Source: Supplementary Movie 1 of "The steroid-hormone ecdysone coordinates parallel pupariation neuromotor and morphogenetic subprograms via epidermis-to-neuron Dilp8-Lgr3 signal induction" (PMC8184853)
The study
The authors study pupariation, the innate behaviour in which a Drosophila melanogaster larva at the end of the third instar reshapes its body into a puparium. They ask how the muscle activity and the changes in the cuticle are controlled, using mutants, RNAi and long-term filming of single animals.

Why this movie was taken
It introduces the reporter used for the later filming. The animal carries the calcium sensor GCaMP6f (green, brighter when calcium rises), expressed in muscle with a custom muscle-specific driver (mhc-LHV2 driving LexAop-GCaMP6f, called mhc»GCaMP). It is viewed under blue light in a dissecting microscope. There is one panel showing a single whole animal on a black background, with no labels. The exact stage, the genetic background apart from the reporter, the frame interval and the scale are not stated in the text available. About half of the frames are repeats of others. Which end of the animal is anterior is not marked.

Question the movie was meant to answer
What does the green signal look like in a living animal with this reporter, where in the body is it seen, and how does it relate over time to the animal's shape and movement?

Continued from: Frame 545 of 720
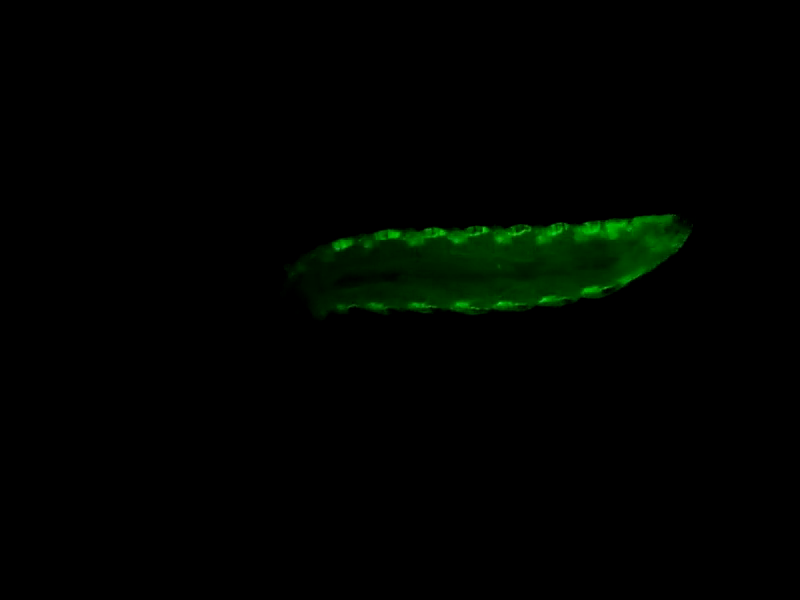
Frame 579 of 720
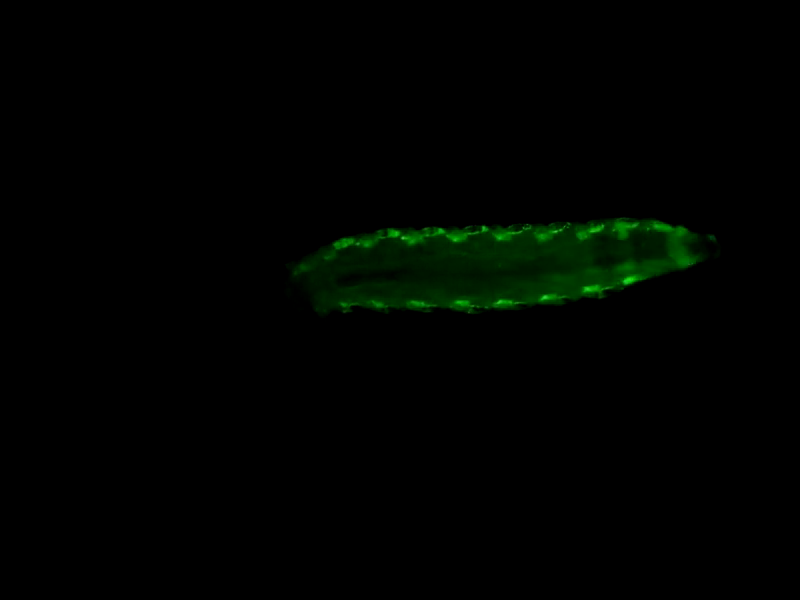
The larva stays between strides: its front relaxes, its head pulses in place, and then the head swings back across the trunk's line, largely undoing the bend. GCaMP fades early in the segments behind the head, while head signal gathers into a distinct block as the front extends slightly. That block brightens and dims about every ten frames, the same rhythm seen between earlier strides, with the trunk at rest and the bend held.

The swing comes late and quickly, toward the bend's outer flank. During it, GCaMP rises on both sides of the front, somewhat more on the outer one: by roughly a fifth over the next few segments, against about a tenth to a sixth on the inner side, with the extra signal spread across the outer body-wall face. Outer longitudinal muscles probably shorten to pull the head over while inner ones co-contract, although slight roll could expose more muscle.

The head block becomes a band across the head behind a dim, narrow snout, as in the earlier probe. A pale speck and faint snout outline had already appeared ahead of the visible head, so snout extension may have preceded the swing. The tail stays fixed and the trunk shows no wave, again favouring local control and weakening the idea that the bend redirects crawling.

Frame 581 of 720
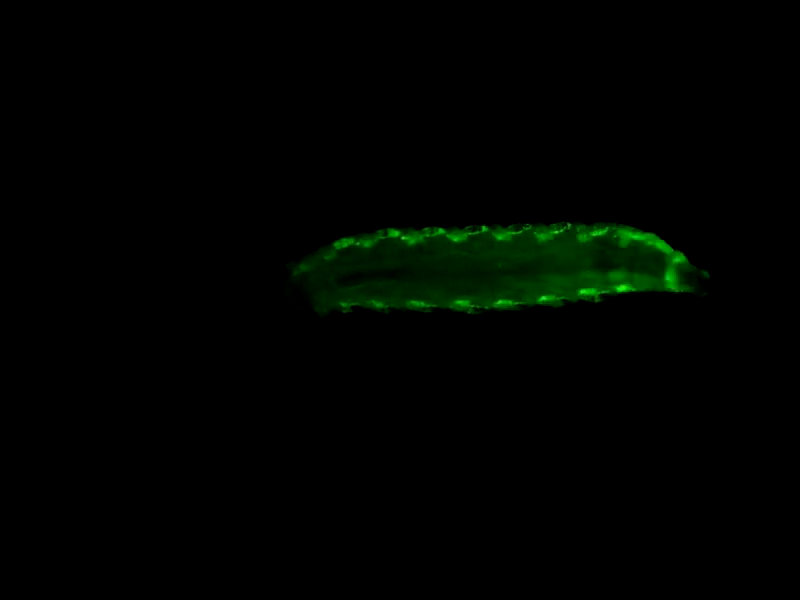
The larva carries its head swing past the trunk's line in one quick step, reversing the earlier bend instead of merely undoing it. Muscles on the newly compressed flank probably pull the head over: the stretch from their foremost patch to the head band shortens by roughly an eighth, while the opposite side keeps about the same length.

Yet GCaMP rises most on the newly outer flank, where a nearly continuous bright strip fills the gaps between patches behind the head. The inner flank brightens only slightly. My earlier suggestion that one-sided activity drives this swing therefore looks too simple. Outer muscles may co-contract to brake or stiffen the bend, although roll could turn more muscle edge-on.

The head band becomes narrower and brighter, chiefly toward the inner flank, which fits local contraction but could include folding. The snout ahead stays dim and extended, and the tail and rear trunk hold still, so this is a head cast without a stride.

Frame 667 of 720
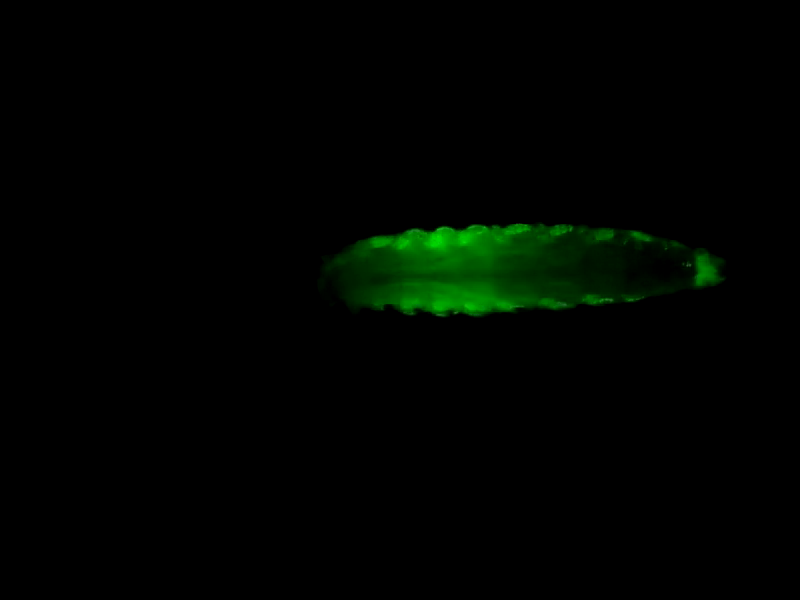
The larva ends the head cast, makes a small tail step that does not become a stride, rests, and then starts another forward stride. The head band fades before the outer-flank strip, the snout broadens and then tapers, and the front eases toward the trunk's line, so the cast leaves no bend for the stride to carry. Meanwhile the tail shifts forward by about a third of a stride's usual step, GCaMP in the rear segments rises by about a quarter on one flank and less on the other, and the signal then fades without travelling. A wave may have begun and failed, or the tail may only have been reset.

The head is then dark and still for a while. Its pulses restart, again about every ten frames, with the bright phase forward, and rear GCaMP creeps up over the same time. The strongest head block, squared and bright, appears together with the surge in the rear trunk, so the head does not simply lead the wave.

The tail then moves forward while the head stays nearly in place. GCaMP surges on both flanks and across the body-wall face behind mid-body, and the rearmost segments are already dimmer. Active segments are roughly a quarter shorter than at rest, whereas those ahead keep their spacing and position, so shortening remains confined to the rear half.

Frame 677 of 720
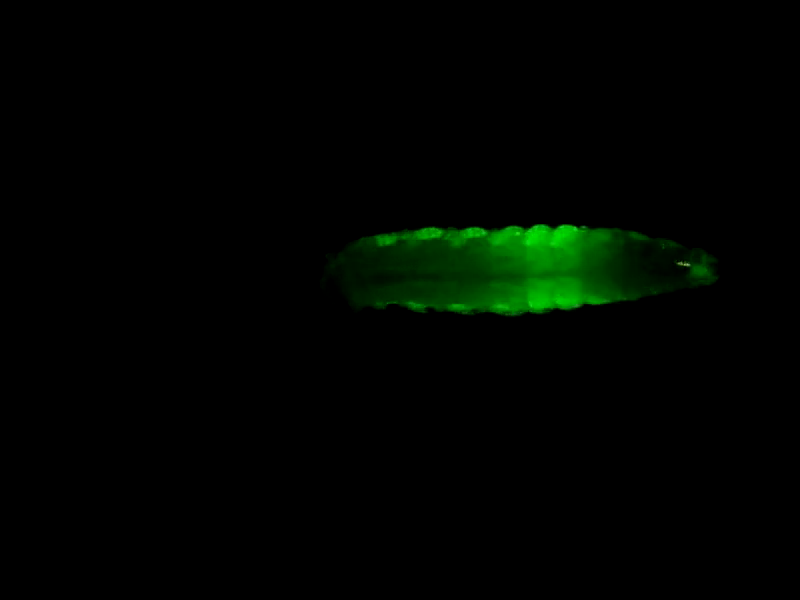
The larva passes its calcium wave from the rear half to just ahead of mid-body, handing the shortening forward between two nearly fixed ends. The peak moves a little over two resting segment lengths, hopping as each segment brightens as a unit, and it ends with two strongly active segments whose trailing edge cuts across the body wall at a segment border. These segments are now about two-fifths shorter than when they were dim, while the rear segments darken and regain their resting spacing, probably stretched as their neighbours contract.

The active segments reach three to four times their resting brightness. Bunching the same muscle into three-fifths of its length could raise the signal by less than twofold, so most of the rise is probably calcium. Contracting segments also brighten in larvae whose muscles carry plain GFP (PMC3156121), so bunching does contribute.

Left and right blocks peak together, with no obvious difference in packing. The flank that was inner in the bent stride is still about a tenth brighter, as it is at rest, so this difference belongs to the view of the body and not to a bend.

The head's squared block loses most of its GCaMP early and then stays steady without pulsing, well before the wave reaches it, and the tip slips back slightly.

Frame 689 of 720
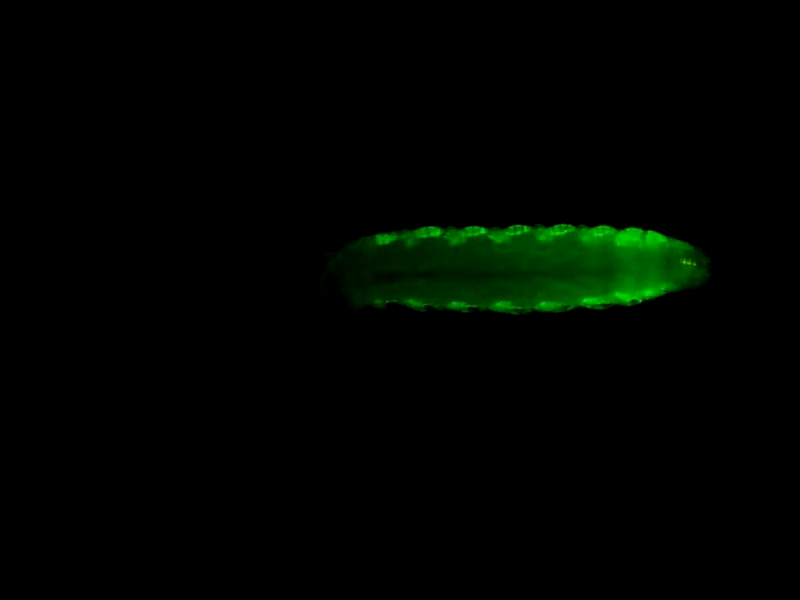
The larva carries the wave into the segments just behind the head, leaving most of the trunk relaxed, but the head has not yet been thrust forward. The wave moves about two segment lengths, and strong GCaMP lets go of one segment at a time, on both flanks together, after the segment ahead has begun to brighten. This fits muscles within a segment switching off nearly together while neighbours overlap in activity; the exact timing of each step is uncertain because the recording itself updates unevenly. Behind the wave, flank patches regain even spacing and show striped bundles, while the tail stays fixed.

The head tip slips back slightly as the squared, lobed snout becomes smoothly tapered and its remaining GCaMP patch fades without pulsing. Since head muscle is not brightening, the tip is probably drawn back by the shortening segments behind it rather than by head muscles actively retracting it. The pale streak near the tip stays almost in place meanwhile; it is probably light glinting off the cuticle or mouthparts, so it says nothing firm about the front sliding over the head.

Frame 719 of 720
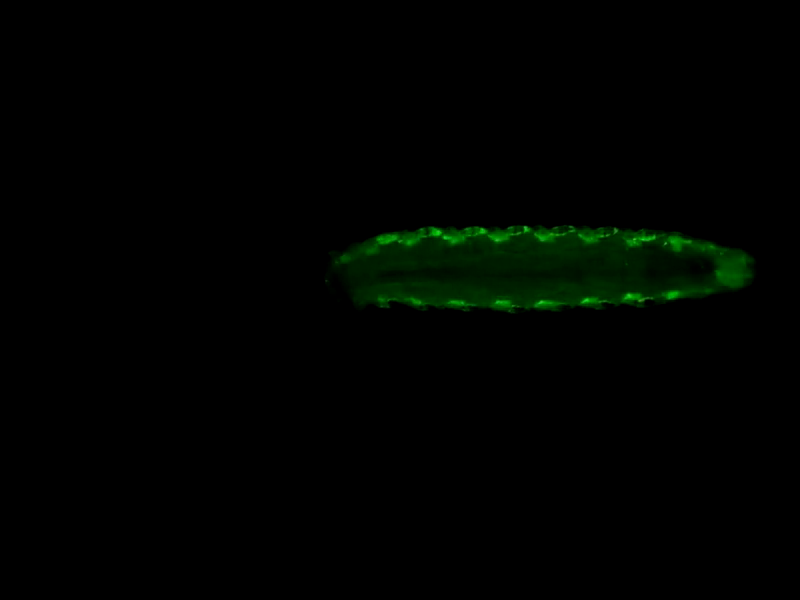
The larva finishes the stride: its last contracted segments relax, its head is thrust forward, and head muscles become active again. GCaMP drops quickly behind the head while the foremost flank blocks move forward and then stop, so the trunk re-extends first. Most of the head's advance follows this drop, fast and then slowing, with the tail fixed. As in earlier strides, body-fluid pressure probably pushes out the soft front.

A distinct head GCaMP block appears during the fast thrust, fades as the head creeps forward, and returns at the farthest reach, where the snout broadens; the tip then slips back slightly as the block dims. Head activity thus resumes once the wave leaves the trunk, as it did after earlier strides, with the bright phase again the forward one. It may shape the front or move the mouthparts. A small rear patch reappears on one flank without spreading, so no new wave is evident.

The movie ends with an elongated, relaxed trunk: its waves reversibly shorten segments, with no lasting puparium-like reshaping.

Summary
The larva crawls by passing contraction through segmental body-wall muscles against its pressurised body fluid. Motor neurons probably raise calcium in left and right muscles of each segment together; active segments shorten, then relax and lengthen. The movie opens as a wave ends near the head (frame 1) and then shows five tail-to-head waves, at roughly frames 35–85, 160–205, 384–430, 500–545 and 650–695. In each, GCaMP rises at the rear as the tail is drawn forward, advances about one segment every five frames through the trunk, and fades behind the head as the front is thrust out, probably by fluid pressure. Each stride moves the tail by about 6–9% of body length. A smaller tail step near 589–601, with a weak rear rise, does not become a wave. Between waves the trunk rests with dim flank patches while the head pulses about every ten frames, extends, retracts and casts sideways (251–285, 465–499, 577–589). The trunk always returns to an elongated shape (249, 437, 579, 719), so all shortening is reversible. The frame interval is unknown, so these are not real times.

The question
The movie answers this clearly for crawling. GCaMP appears as paired, segmental patches along both flanks, across the body-wall face during contraction, and in the head. At rest it is weak but visible (frames 249, 437, 719). It rises and falls with shape: bright segments are compressed, and dim ones regain their spacing (65–67, 405–415, 667–677). Trunk signal rises about three- to fivefold while segments shorten by at most two-fifths, so bunching alone cannot explain it; but contracting muscle also brightens with plain GFP in other larvae (PMC3156121), and no such control is shown here. Left-right brightness cannot be read directly as activity: one flank is brighter even at rest, and which one changes during the movie, probably as the body rolls. In the regular head pulses a bright head is a forward one, although the head band is also bright during retraction (251). Pupariation itself is not seen, so the movie says nothing about its muscle program.

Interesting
1. Head calcium pulses about every ten frames in most rest periods (99–167, 219–247, 361–393, 551–571, 629–653) and holds steady while a wave crosses the trunk (173–193, 395–413, 513–533, 671–687). With each pulse head muscle gathers toward the tip. The head may have its own rhythm, for example for mouth hooks or pharynx, whose motor neurons are separate in other work (PMC4529123), and it may be suppressed during peristalsis. I am fairly confident of the rhythm and its pauses, unsure of the muscles and function. Test: image mouth-hook movement and identified head muscles during free crawling, while silencing their motor neurons.

2. During casts, GCaMP rises on the stretched outer flank as well as the compressed inner one (341, 519, 581). Co-contraction may stiffen or brake the bend. Confidence is moderate, because roll could expose more muscle. Test: ratiometric imaging with a calcium-insensitive red protein, resolving single fibres.

3. A wave crossed a bent front (519–545) with about the same relative rise and duration on the inner and outer flanks as in a straighter trunk (667–689). The wave may therefore run symmetrically through a bend set up beforehand, leaving turning to the head cast. Confidence is low, with one example seen in an uncontrolled view. Test: compare many bent and straight strides with fibre-level ratiometric imaging.

